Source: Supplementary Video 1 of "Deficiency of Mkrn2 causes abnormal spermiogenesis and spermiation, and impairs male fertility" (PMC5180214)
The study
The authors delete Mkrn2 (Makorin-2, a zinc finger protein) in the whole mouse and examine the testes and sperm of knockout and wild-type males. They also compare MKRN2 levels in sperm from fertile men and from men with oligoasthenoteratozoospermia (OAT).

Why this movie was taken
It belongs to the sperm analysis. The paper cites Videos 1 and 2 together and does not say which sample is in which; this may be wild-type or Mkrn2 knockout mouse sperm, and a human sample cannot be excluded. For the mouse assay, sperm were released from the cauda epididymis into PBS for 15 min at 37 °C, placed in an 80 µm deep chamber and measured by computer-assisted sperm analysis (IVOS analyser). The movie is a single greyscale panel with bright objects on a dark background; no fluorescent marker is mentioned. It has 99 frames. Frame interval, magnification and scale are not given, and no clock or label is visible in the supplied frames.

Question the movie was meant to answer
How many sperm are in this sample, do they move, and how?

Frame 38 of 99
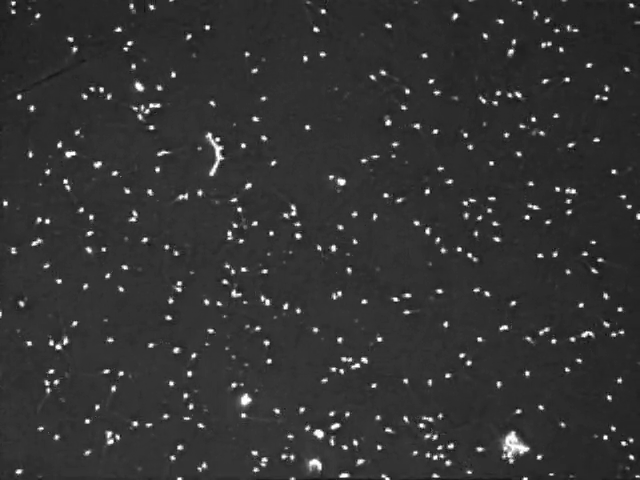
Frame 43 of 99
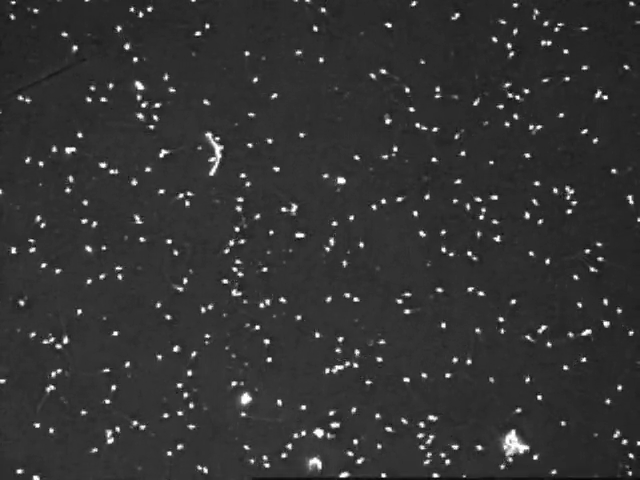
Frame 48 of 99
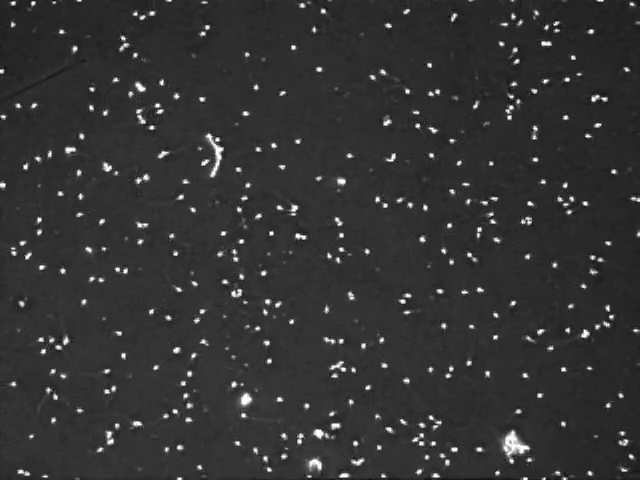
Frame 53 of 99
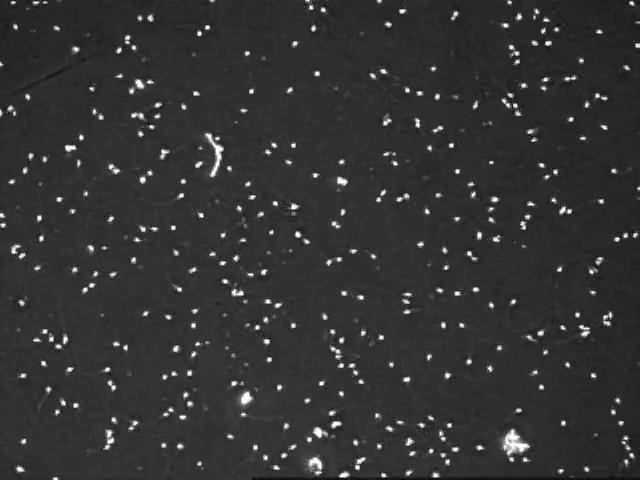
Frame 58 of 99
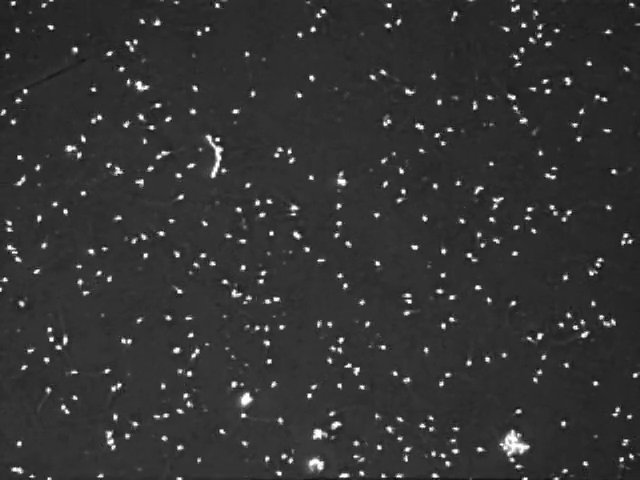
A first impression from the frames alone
A swimmer may have stopped during the movie, its tail becoming visible as it did. Moving heads occupy or cross this spot in the early sheets. From about frame 34-45 a head with a short visible tail sits there, and it keeps place and tail direction to frame 99. Most still cells were already still at frame 1, so this may be a switch from motile to arrested caught live. Beating tails blur, so a tail that becomes visible would fit a stopped flagellum. Arrival followed by sticking, sudden loss of beating, or a still cell masked earlier by passing swimmers could each explain it. The sheets skip frames, so the identity of the arriving cell is inferred. A rate of such stops would show whether the immotile pool is fixed or still filling.

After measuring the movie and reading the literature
The "stopped" sperm was already still
The one sperm thought to have stopped swimming was already motionless, with its tail faintly visible, in the first frames; passing swimmers then partly hid it and it ended about 5 pixels away, with the part of its tail nearest the head looking brighter.

The question was whether one sperm, below and left of the curved rod, stopped swimming during this short movie and so revealed its tail. It did not. Two still cells fit the description, and neither of the two arrives during the movie.

The nearer, A (x 180, y 195), has the same head position and long tail from frame 1. The better match, B (x 178, y 290), does carry a short bright tail stub in late frames. It too is there at the start: an isolated head at (174.3, 286.5) in frames 1-6, steady within about half a pixel, with a faint tail curving up and left. I drew that curve from frames 1-4 and tested it, unshifted, in frames 5-9. Contrast was 4.05 grey levels, and none of 1000 random placements reached it. The first reader's refutation, a fixed head with its tail at this spot before frame 34, is met wherever the cell is not covered.

Swimmers reach B in frames 8-16 and 25-43. Between the two bouts it is seen cleanly in place. During the second, one head of three keeps the right-hand position in frames 29-31, the other two leave, and the original tail curve is found again afterwards, above 99% of random placements in frames 44-53. A swap of cells is therefore unlikely, though no marker excludes it.

Part of the observation is real. The stub brightens from 13 grey levels above background to 39-49, then falls to 32. Whole-field focus is unlikely to be the cause: across 67 isolated still heads the median change is +1.9, and cell A dims. Arrest cannot be the cause, since B was already still. Turning or tilting on contact is my inference. It is not established: marked stub change was seen in 5 of 16 displaced heads, but also in 7 of 51 undisplaced ones.

Displaced still heads are common in this crowded sample: 33 of 142 moved more than 3 px between first and last 20 frames, against 0 of 44 in sparse Video 2. Pushing by swimmers fits, but the samples differ and crowding weakens the matching. B also drifts 1-1.5 px late without clear contact, which I cannot explain.

Two swimmers elsewhere appear to join a still cell and stay. Sticking would explain both; no rate can be given.

The source paper reports population motility only, in the text passages and figures checked. Occlusion in sperm tracking, slide adhesion and agglutination are known. The finding is a misreading caused by skipped frames and overlap.

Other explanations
1. A swimmer stopped here: about 0.02. For: bright stub appears after frame 34. Against: still head and tail present from frame 1, independently tested in frames 5-9.
2. Identity swap in the cluster: about 0.03. For: heads overlap in frames 25-28 and 32-36. Against: one head keeps the right-hand place in frames 29-31 and the original tail curve is found after contact, 3.58 in frames 44-53, above the 99th percentile of 2.16.
3. Weak residual movement of the resident: about 0.1 as an added factor. For: slow drift of 1-1.5 px in frames 53-60 and 91-99. Against: SD 0.2-0.3 px in 61-80.
4. Whole-field focus drift brightening the stub: unlikely; median change over 67 still heads is +1.9, cell A falls.
5. Another real kind of event elsewhere: swimmers joining still cells and staying, 2 candidates judged by eye, (614,321) from about frame 59 and (176,342) from about frame 67. Sticking or entanglement would explain them; loss of beating is not shown.

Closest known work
PMC5864867 (opened by keyword), nearest: human sperm tracking, naming collision and occlusion as difficulties. Same: overlap confuses cell identity. Differs: no false arrest of this kind in the passages read. Left as new: nothing of biological weight, only this one instance.
PMC7794428 (opened by keyword): coral sperm stick to CASA slides and motility is underestimated; BSA cures it. Different species, population measure.
PMC7463926 (opened by keyword): bovine sperm head-to-head agglutination; agglutinated cells can remain motile. Relevant only to swimmers joining still cells.
PMC11509676 (opening of abstract only): passive particles among motile bacteria; a different system.
A search for live single-cell arrest returned nothing close.

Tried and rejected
- Census of arrests from still heads in the first and last 20 frames: no usable rate, because crowding gives false entries both ways. No synthetic-arrest sensitivity test was run, so it is not evidence that arrests are absent.
- Candidate (350,375): settles from about frame 77, but was still at (356,371) in frames 57-71, and a still head at (359,358) vanished near frame 25; may be one pushed cell.
- Candidate (104,162): tracked back to a still head at (115,172), with possible identity switching.
- Backward nearest-head tracking switches identity in crowds; not used for rates.
- First tail test drew the curve from the tested frames, and its 'best shift' locked on to the bright stub. Replaced by the unshifted test in a check.
- Stub brightening as a signature of displacement: 5 of 16 displaced against 7 of 51 undisplaced; not established.

